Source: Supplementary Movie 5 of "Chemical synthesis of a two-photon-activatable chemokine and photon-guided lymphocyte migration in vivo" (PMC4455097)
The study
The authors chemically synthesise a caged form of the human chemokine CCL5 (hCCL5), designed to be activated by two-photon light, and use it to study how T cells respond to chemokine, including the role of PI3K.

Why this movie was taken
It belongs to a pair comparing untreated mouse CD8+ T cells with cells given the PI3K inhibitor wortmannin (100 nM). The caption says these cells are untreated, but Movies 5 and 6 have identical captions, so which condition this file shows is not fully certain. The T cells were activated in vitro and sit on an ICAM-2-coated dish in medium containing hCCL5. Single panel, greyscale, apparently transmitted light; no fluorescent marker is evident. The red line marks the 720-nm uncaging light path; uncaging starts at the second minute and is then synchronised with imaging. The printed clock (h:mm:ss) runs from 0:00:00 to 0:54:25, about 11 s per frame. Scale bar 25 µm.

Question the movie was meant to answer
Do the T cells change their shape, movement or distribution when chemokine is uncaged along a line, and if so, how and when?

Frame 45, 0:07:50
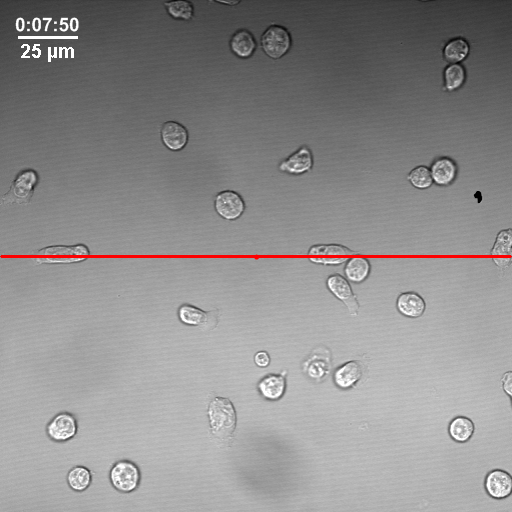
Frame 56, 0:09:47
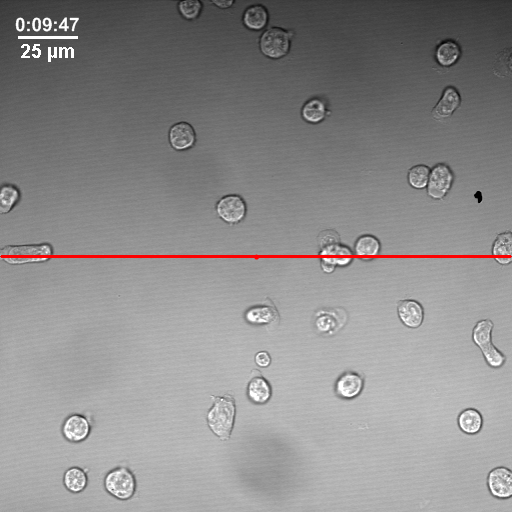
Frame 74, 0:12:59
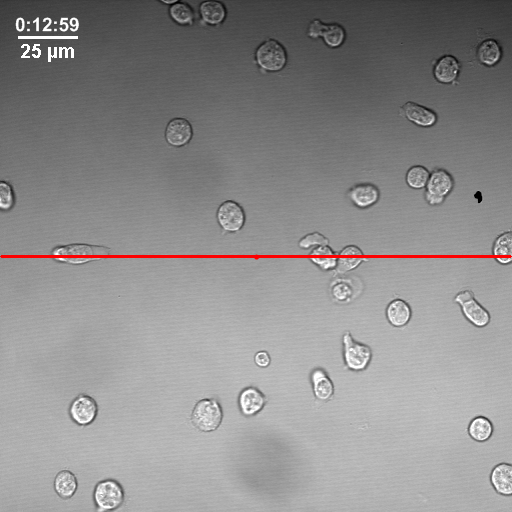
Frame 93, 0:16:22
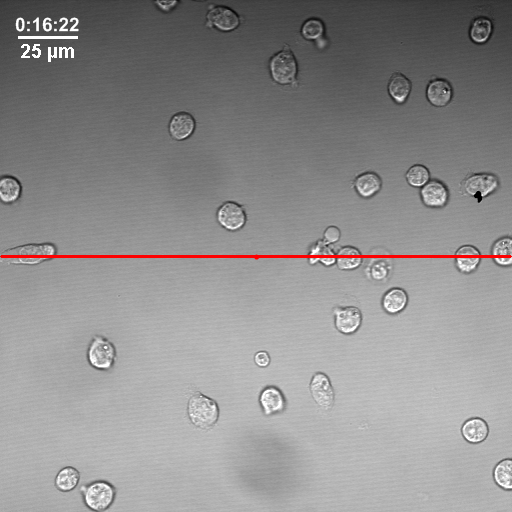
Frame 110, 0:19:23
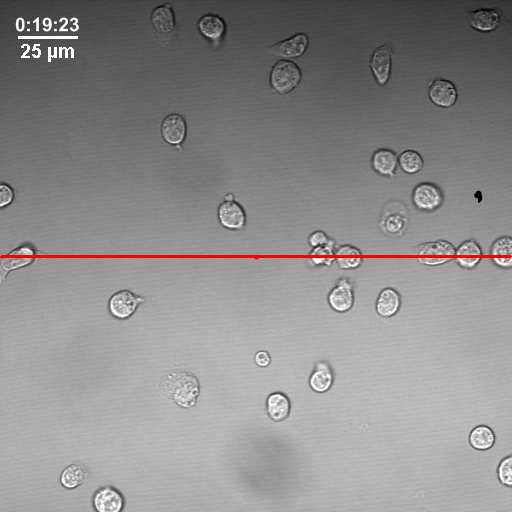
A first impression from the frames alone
One T cell shuttles along the line and turns around at nearly the same place, where the visible line ends. Seen: this cell makes long back-and-forth runs on the line. Its outward turning points (about frames 62, 114 and 180) all fall within roughly 10 µm of the same spot at the field edge. Its inner turns (about frames 74 and 149) are at different positions, and only the second follows contact with another cell. The notes treat the ridge as setting no direction along itself and stress contact reversals. Inference: the outer turns could mark the end of the uncaged stripe, where the cell runs out of chemokine and repolarises inward. That would be repeated readout of an axial gradient at the stripe end by a single cell, in a file that may show PI3K-inhibited cells. Chance reversal, an unseen cell outside the field, or an intrinsic polarity oscillation (roughly 9-12 min between outer turns) are alternatives. The cell is partly out of view at the third turn.

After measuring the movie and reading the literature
T cell shuttles along chemokine line, turning near its end
One drug-treated T cell crawled back and forth on a light-drawn chemokine line and turned inward on all three of its visits to the left edge of the picture, but whether the attractant ends or weakens there was never measured and chance is not excluded.

The test that would decide this could not be run: nobody recorded where the laser line ends, how much chemokine it freed along its length, or what lies beyond the picture. What follows is one cell.

That cell does shuttle. It is continuous through the kymograph and frames. It runs left from frame 27 and turns inward on all three visits to the left edge, at frames 60-62, 120 and 178-184. Its trailing edge then lies 18, 9 and 7 µm from the field edge. The second turn is later than the reader's frame 114, after a failed turn at 103-107. The front is out of view each time, so its turning point is unknown.

Much speaks against a firm reading. The cell also turned in mid-line at frames 76-80 with nothing there. Random runs of its own lengths cluster this tightly in 17% of simulations, exponential runs in 5%. In untreated Movie 6 one of two scored arrivals returned, while touching a neighbour, and the other left the field and was not seen again. At one of three visits the cell pushed a process 8 µm further off the line than usual; I first took this as a sign of lost guidance, but a neighbour made a smaller probe in mid-line.

What favours a weak left end is the wider pattern. Line cells drift right in most bins and pile up on the right in both line movies. In the heart movie they gather on the right too, and cells there darken while those on the left stay red, though my crude red measure disagreed in two of seven blocks outright. A higher laser dose on the right would explain this; it is inferred. The crawler's own first run went the other way.

The condition is clear. Fig. 3a's wortmannin row matches this file, so the caption of Movie 5 is wrong. That does not make the turns a PI3K effect, which was not tested.

The paper shows stills of the experiment; the passages read mention neither shuttling nor the left-right bias. The nearest paper opened has cells shuttling on adhesive microlanes and turning inward at the ends; neutrophils also oscillate between opposing gradients. Only the setting is new, and an ordinary return to chemokine would be enough. A short line ending well inside the field, with dose measured along it and turns mapped over many cells, would settle it.

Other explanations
1. Spontaneous polarity reversal or oscillation, clustered by chance: about 33%. For: 1 of 2 inner turns in frames 27-160 was free of contact; bipolar start; clustering has 5-17% chance probability; outer turns about 59 and 61 frames apart (10.5-11 min). Against: three of three visits end in return.
2. Unseen cell or obstacle beyond the edge: about 14%. For: the front is hidden and contact does precede reversal at frame 149. Against: it must act at three times over about 21 min, with the trailing edge at different positions.
3. Self-made gradient or desensitisation on used stretches: about 5%. No readout; untested.
4. Stage drift, splice or focus artefact: about 3%. Red line and black mark stay fixed, no duplicate frames.
A wortmannin-specific effect is not supported and not tested: 1 treated cell against 1 untreated return that involved contact.

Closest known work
PMC7153896 (opened, nearest): single MDA-MB-231 cells shuttle pole to pole on short adhesive microlanes, depolarising at the end and repolarising inward. Same motion; differs in cell type, hard adhesive edge and about 100-min turns.
PMC4455097 (opened, source): T cells turn towards an uncaging focus, wortmannin included. No line-end turning or shuttling described.
PMC3897492 (opened): neutrophils oscillate between opposing IL-8 and LTB4 gradients. Same back-and-forth; two gradients, no stripe.
PMC10562802 (opened): naive T cells and CCL21 gradients; no stripe-end reversal in the passages found.
PMC4422560 and PMC10553818: search abstracts only.
Left as new: only the setting, shuttling of 1 T cell on a soluble, light-made chemokine line.

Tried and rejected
Blob tracking merged the crawler with a neighbour after frame 134; later turns were read from frames and kymograph. My first draft said guidance elsewhere suppresses off-line probing; the check in a check (1 of 3 visits, smaller mid-line probe by a neighbour) does not support that, and it was withdrawn. The heart red-fraction measure is crude, does not control time on the path and is inconsistent between blocks. Movie 11 not tracked. The idea that the line sets no direction along itself is doubtful given the drift in a check.

